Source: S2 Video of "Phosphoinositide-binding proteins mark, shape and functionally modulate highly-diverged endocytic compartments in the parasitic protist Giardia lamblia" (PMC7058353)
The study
The authors examine PIP lipids, the proteins that bind them, and uptake of fluid by trophozoites, the proliferating, flagellated stage of this intestinal parasite. One approach is to treat cells with neomycin, an antibiotic that binds PIP headgroups, mainly PI(4,5)P2, and then measure uptake of fluorescent dextran.

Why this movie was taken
It belongs to a set of four showing cells after 50 minutes at 37°C with 0, 2, 7.2 or 15 mM neomycin; this one is 2 mM. The uptake experiment itself used 7.2 mM. The cells are non-transgenic WB trophozoites. Single grey transmitted-light panel, apparently DIC (not stated for the movie), with no fluorescent marker. The printed clock runs from 15:05:37 to 15:06:30 on 5 December 2019, about 53 s; the file has 13 frames, about 12 of them distinct, and the exact interval is not stated. Scale bar 17.9 µm.

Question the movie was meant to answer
What is the condition and motility of trophozoites after this neomycin treatment?

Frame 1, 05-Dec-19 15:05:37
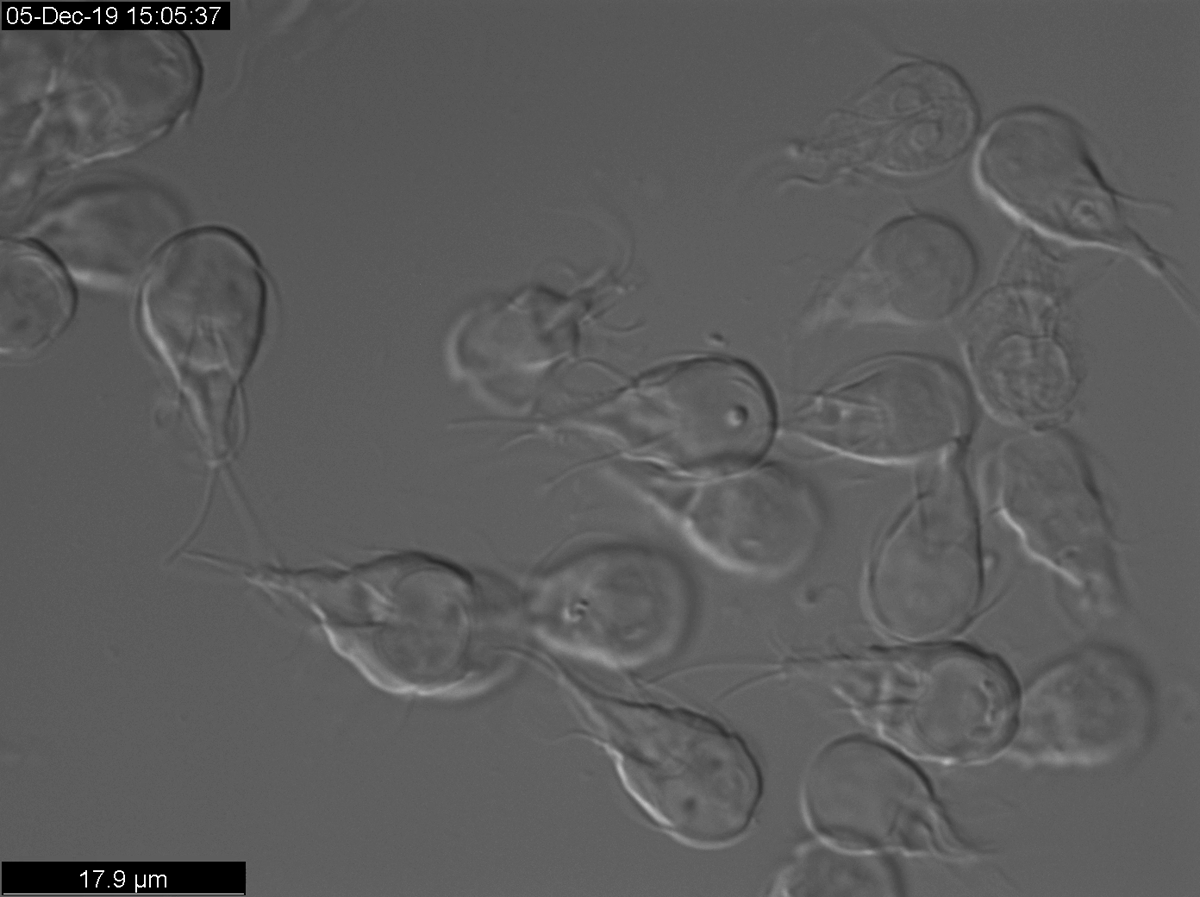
These are Giardia trophozoites, teardrop-shaped cells with a broad front and a tapering tail. A microtubule-based ventral disc grips the gut lining or glass, and four pairs of flagella drive swimming. In other work, cells with poorly beating flagella attached more slowly but kept their grip, so beating positions the cell rather than holding it (PMC3150270). The cell feeds partly by taking fluid into peripheral vacuoles, endocytic compartments lying mainly beneath the dorsal plasma membrane, where clathrin-associated proteins carry PIP-binding domains (PMC4954726). Neomycin binds PIP headgroups, mainly PI(4,5)P2, so it could disturb uptake, but a drop in dextran would mean little if the drug had simply killed or paralysed the cells. This movie checks that at 2 mM, below the uptake dose.

After 50 minutes, most trophozoites keep their shape: smooth, rounded fronts, disc outlines in several, and flagella extending from tapered tails. They lie crowded, some overlapping at different depths, so blurred cells are probably out of focus rather than damaged. A few look less healthy. One flat, low-contrast cell shows two round bodies, probably its paired nuclei, as if it had lost cytoplasm, and neighbours have granular interiors or ragged margins. Whether neomycin or handling caused this needs the 0 mM control. Flagellar beating and attachment cannot be judged from a single frame.

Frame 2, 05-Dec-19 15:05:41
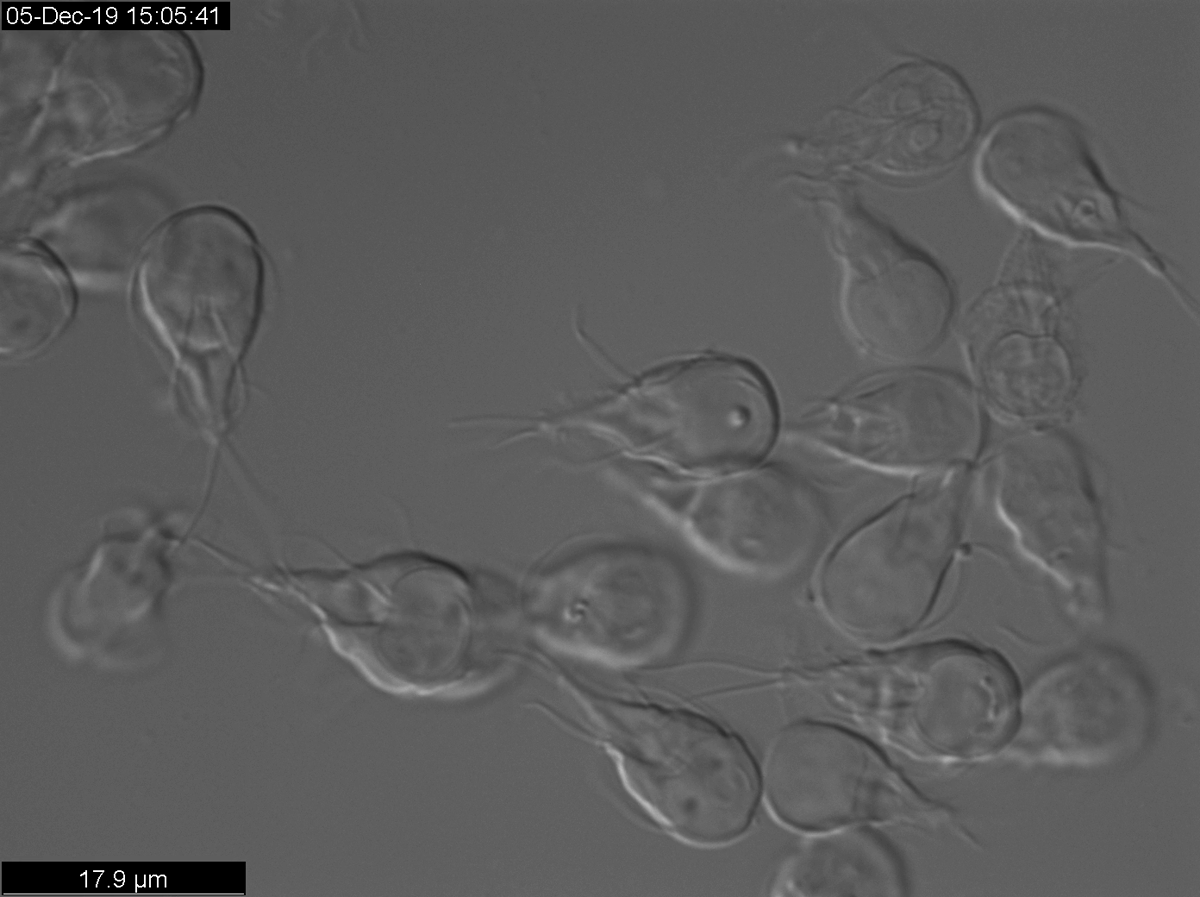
Several trophozoites are moving under their own power, so 2 mM neomycin for 50 minutes has not paralysed this population. Next to the flat, two-nucleus cell, one trophozoite pivots by roughly 80° within 5 s, swinging its tail toward that cell while the broad front shifts only 3–4 µm. Two others turn less, and the central trophozoite holds its body still while a flagellum takes up a new position. Flow should turn neighbours alike, yet these cells turn differently, so flagellar beating is the likelier driver, perhaps with discs loosely held or detached. Cells that stay put do not rule out flow, because a gripping disc would resist it.

The blurred cell with splayed flagella has left the centre, and a similar one now lies beside the left-hand tails. If it is the same cell, it covered about 35 µm, roughly 7 µm/s or a little more, by swimming or drifting. The flat cell and its granular neighbour do not move, consistent with damage, though firmly attached healthy cells would also stay still.

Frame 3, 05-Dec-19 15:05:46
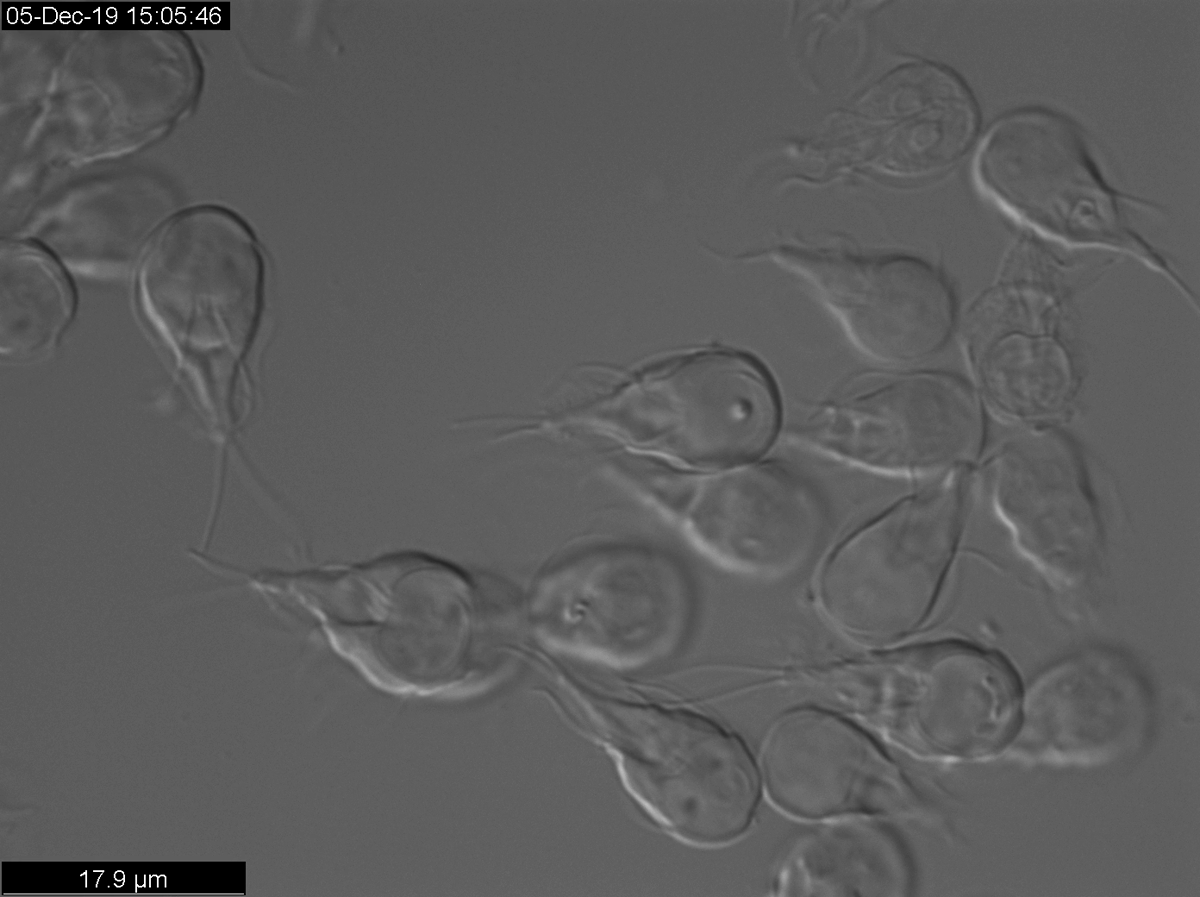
The same trophozoite next to the flat cell is still active, but it now swings back: its tail returns through roughly 30° in 5 s, reversing part of the previous turn, while its disc-bearing front stays in place. A reversal about a fixed front looks more like to-and-fro turning on a loosely held disc than steady spinning, although its neighbours may also hem it in. Flagellar beating, perhaps with bending of the tail, probably drives it.

Elsewhere, flagella change position on bodies that stay put; the central trophozoite has lowered the one it held upright. In untreated Giardia the ventral flagella beat at about 9 cycles per second (PMC3150270), so frames this far apart show that flagella move, not how well.

The blurred cell beside the left-hand tails has gone, so it was not attached, but swimming and drift remain unresolved. A faint, out-of-focus cell has appeared above the two-nucleus cell. That cell and its granular neighbour again do not move, which slightly strengthens the case for damage.

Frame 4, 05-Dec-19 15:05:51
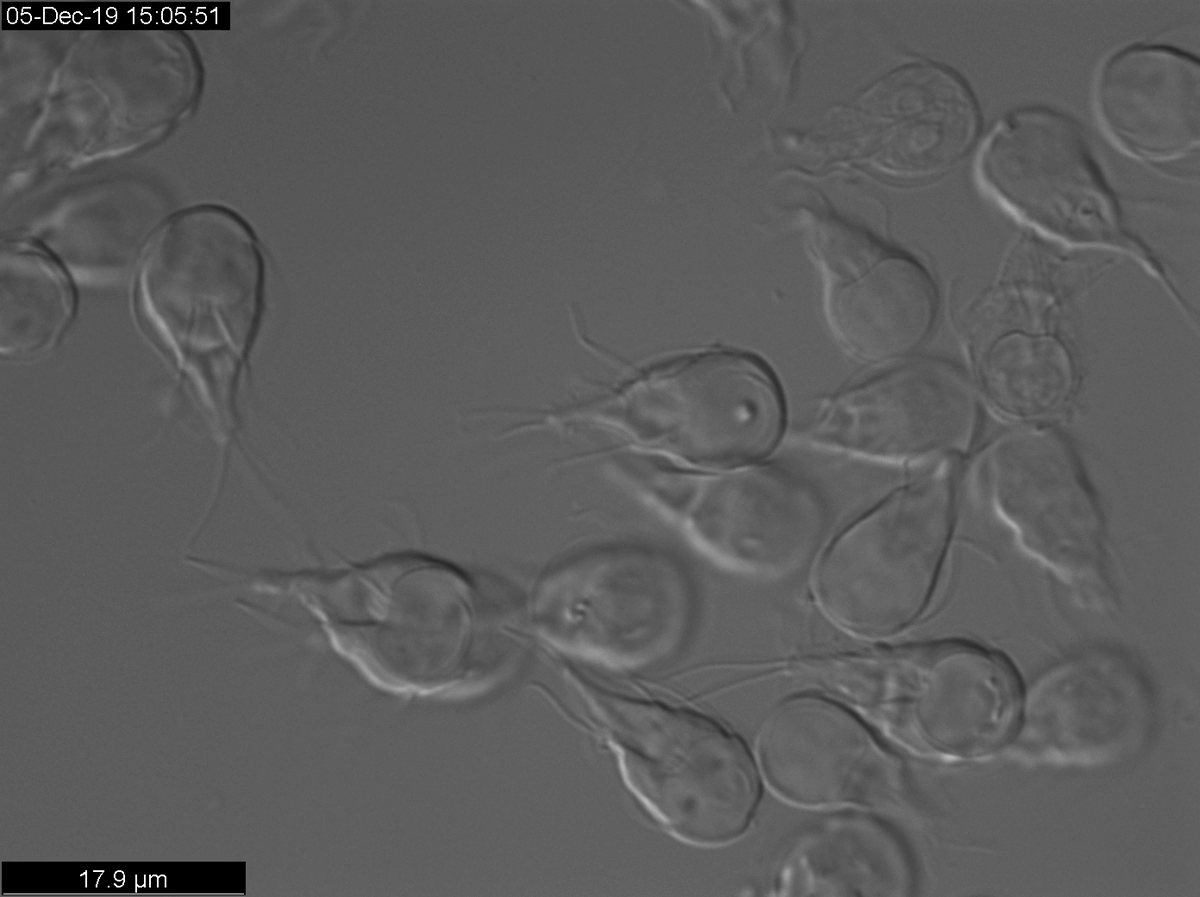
The same trophozoite below the two-nucleus cell reverses again, carrying its tail back toward that cell through roughly 25° in 5 s while its front shifts by only 1–2 µm. It is thus rocking to and fro rather than turning one way, as a weakly held disc would allow. The rear edge of its disc is distinct, as it was 10 s ago when the tail lay at this same angle, so the clearer edge may come from the direction of the optical contrast rather than a real tilt. A visible disc does not show whether it is attached.

The central trophozoite stays put but has raised the same flagellum again and holds another to the opposite side, and a flagellum newly shows beside the tail of the lower left cell. These cells still move their flagella without travelling, as expected if their discs hold them in place.

A smooth, rounded trophozoite has entered beside the upper right cell, while the faint cell at the top is gone or has shifted about 5 µm to become the ragged, blurred one nearby; swimming or drift could explain either. The two-nucleus cell and its granular neighbour remain still. The neighbour keeps a clear disc outline despite its ragged margin, so its disc skeleton appears to persist even if the cell is damaged.

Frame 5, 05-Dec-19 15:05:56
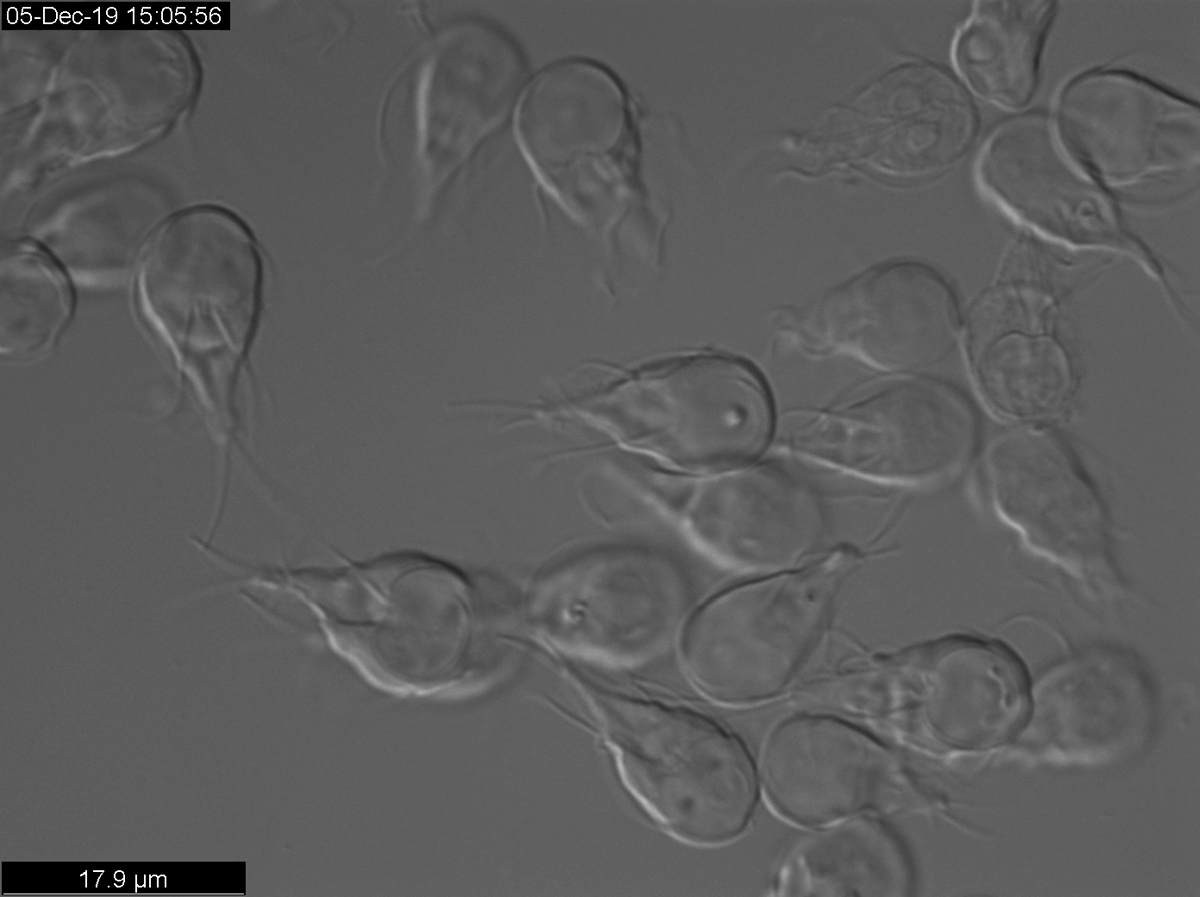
Some trophozoites are now relocating as well as turning, so at least part of this 2 mM population is not firmly attached. The teardrop cell in the lower cluster moves about 10 µm in 5 s, broad front first, turning only some 15° as its tail trails flagella. Several immediate neighbours hardly shift. In other work, trophozoites skim over a surface with the disc rim still close to it (PMC3150270), and that would fit here. Its heading is close to that of the blurred cell seen earlier, though, so flow over a briefly released disc cannot be excluded. Its net 2 µm/s is a minimum, because the path between frames is unseen.

The pivoting trophozoite swings its tail back away from the two-nucleus cell, through roughly 65°, while its front moves about 2 µm, again consistent with a weakly held disc. Two well-shaped trophozoites with flagella have arrived in the open upper area, and another cell has entered near the two-nucleus cell; their routes are unknown. The ragged cell at the top has left its position, so it was not fixed there. The two-nucleus cell and its granular neighbour remain still, strengthening the contrast with the mobile cells without revealing what damaged them.

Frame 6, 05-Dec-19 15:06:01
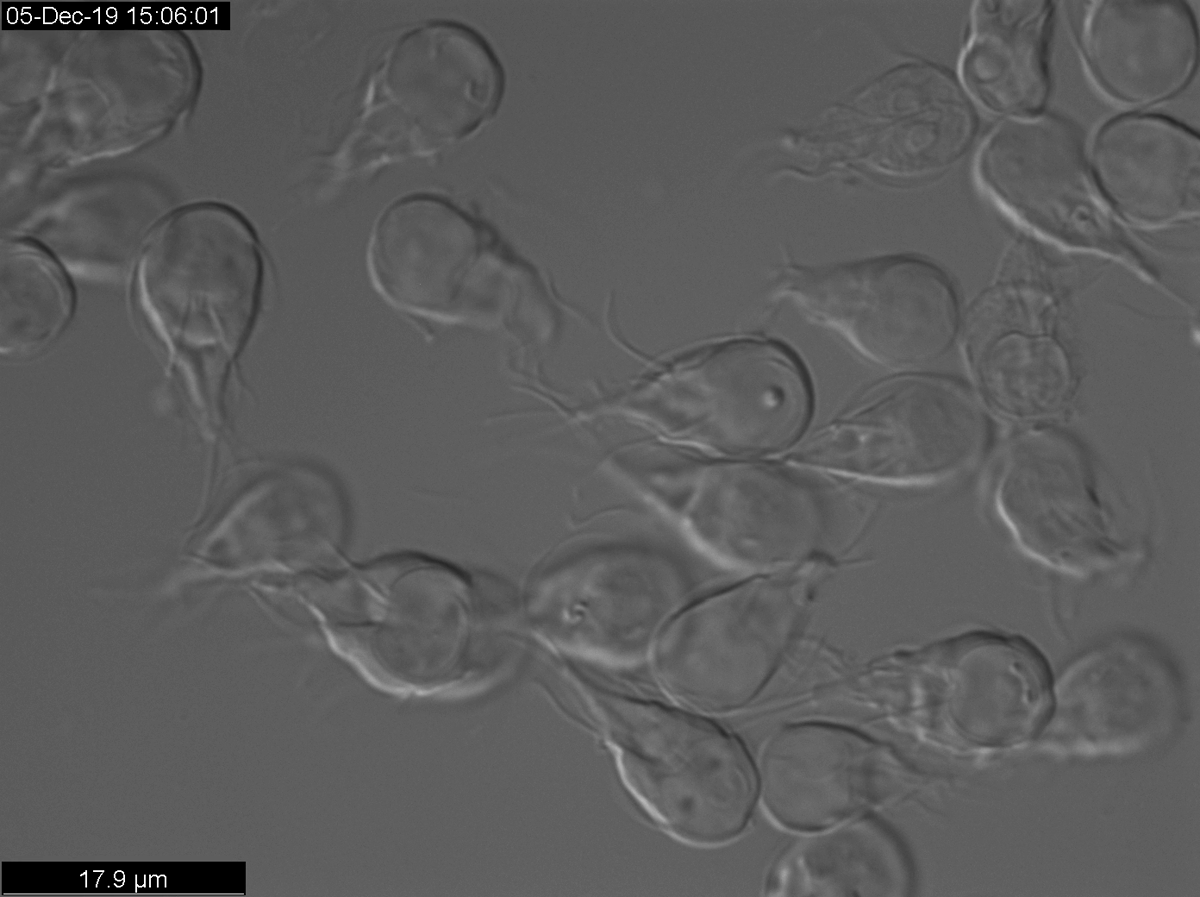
More of the crowd is now creeping forward as well as turning, so the 2 mM cells can still generate directed movement. The central trophozoite, which had held its place, advances about 3 µm broad front first with its flagella rearranged, so it is not fixed to the glass. The teardrop cell in the lower cluster continues 2–3 µm front first, slower than before, while the disc-bearing cell beside it advances 1–2 µm the opposite way, also front first. Such opposed steps fit independent flagellar propulsion better than flow, although contact may also push neighbours along.

The pivoting trophozoite swings its tail back toward the two-nucleus cell by roughly 30°. The cell below the granular neighbour has shortened its outline, its tail now bent up or rolled to one side, a posture change by a cell that stays in place. In the open upper area, tail directions suggest that one cell has shifted about 15 µm, largely sideways, while the other moved only about 2 µm and rolled flat. Sideways travel is a poor fit to swimming, so drift may carry that cell. A blurred, probably unattached cell now sits beside the left-hand tails. The two-nucleus cell and its granular neighbour remain still.

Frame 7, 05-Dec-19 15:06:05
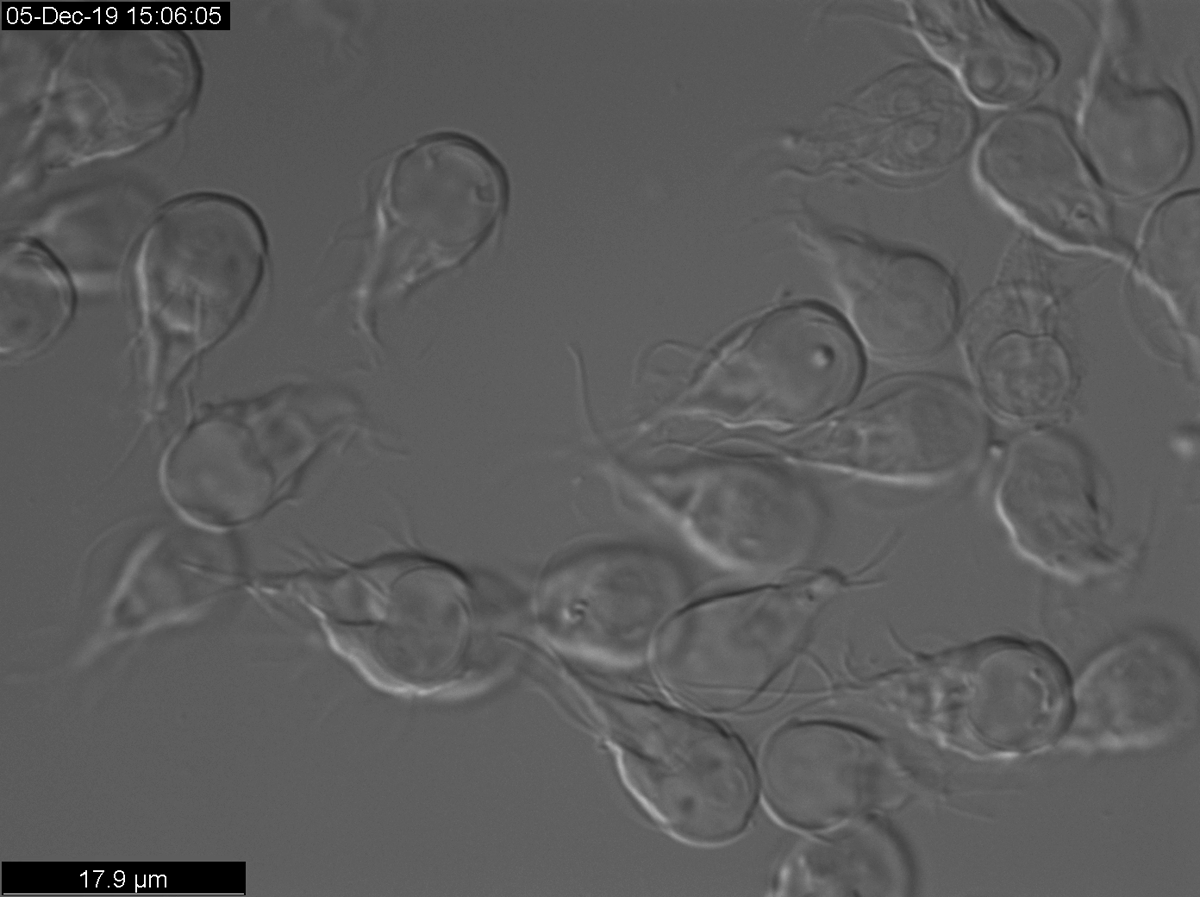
Unattached trophozoites now travel on a partly shared heading while others grip or turn in place, so their travel alone does not show strong swimming. Both cells in the open upper area have moved. The one with a small notch in its front rim shifts about 8 µm tail-first. The other probably becomes the well-shaped cell just below the left-hand tails, about 22 µm away, having turned so that its broad front leads. The blurred cell below shifts some 10 µm tail-first. Three cells displaced roughly the same way in different postures fit slow flow better than three swimmers, though the front-first cell may also be swimming.

Clearer self-propulsion comes from cells going the other way: the central trophozoite advances nearly 5 µm front first with flagella looping behind it, and the disc-bearing cell another 1–2 µm. The pivoting cell swings its tail a further 20–25° in the same direction about a nearly fixed front. The left-hand cell turns its tail by a similar amount as the newcomer passes it, perhaps pushed. At the upper right, crowded cells shift and reorient, yet the two-nucleus cell and its granular neighbour still do not move.

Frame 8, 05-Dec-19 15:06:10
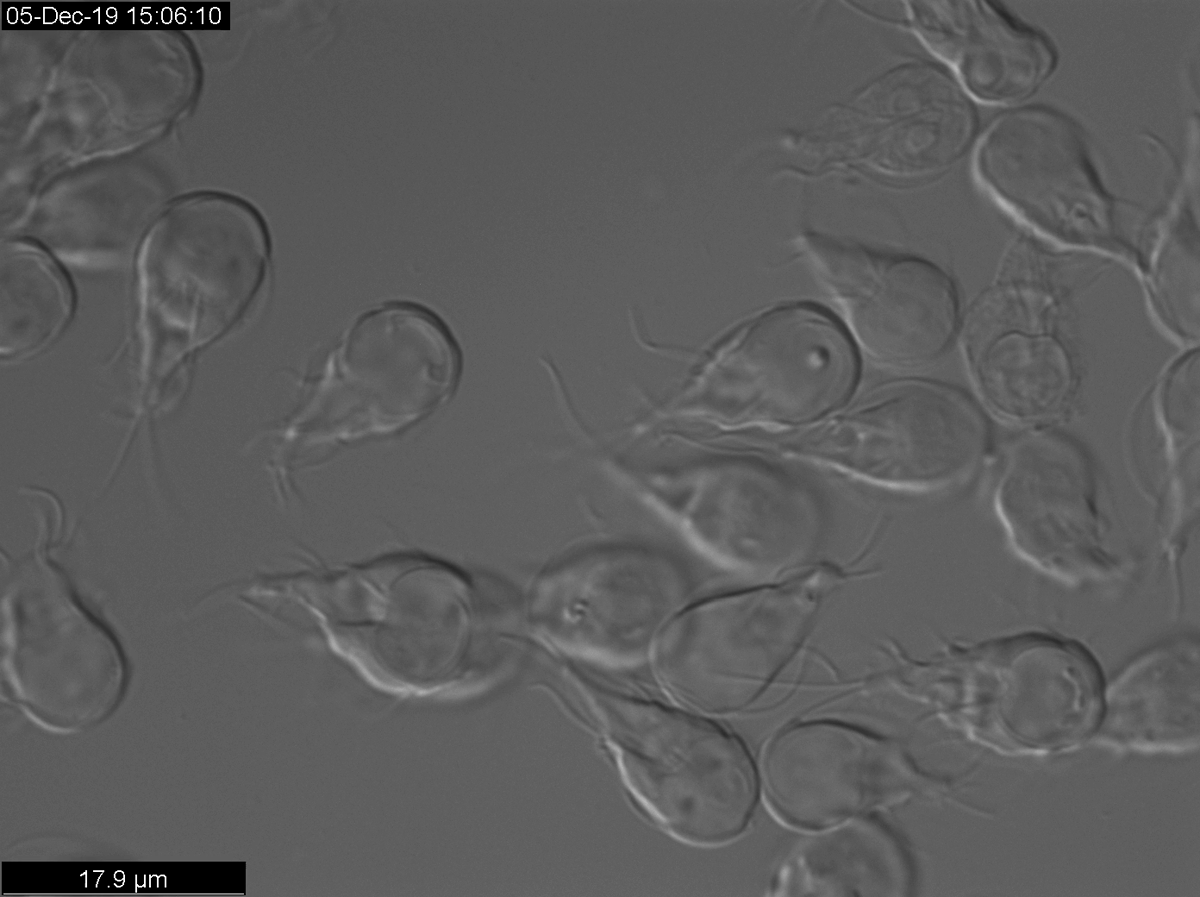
Unattached trophozoites keep changing places while their neighbours stay put, so some 2 mM cells are loose and others appear to be gripping. The cell with the notched front rim, last seen in the open upper area, moves about 13 µm, largely tail-first, while turning some 20°. Giardia normally swims front first, so drift or an unseen loop is likelier than direct swimming. The well-shaped and blurred cells below the left-hand tails have both left. A cell now lying further along the same heading, with its front leading, is probably the well-shaped one, about 18 µm on, although its identity is not certain. The two cells again go roughly the same way in opposite postures, as flow would carry them.

The central trophozoite has paused after its forward steps, yet its flagella are rearranged, so stopping did not mean paralysis. The pivoting cell has barely turned. In the lower cluster, the disc-bearing cell advances 2–3 µm front first, its third and longest successive step, against the general drift and therefore probably self-driven. The cell ahead shifts the same way, perhaps pushed or also swimming. The two-nucleus cell and its granular neighbour remain still.

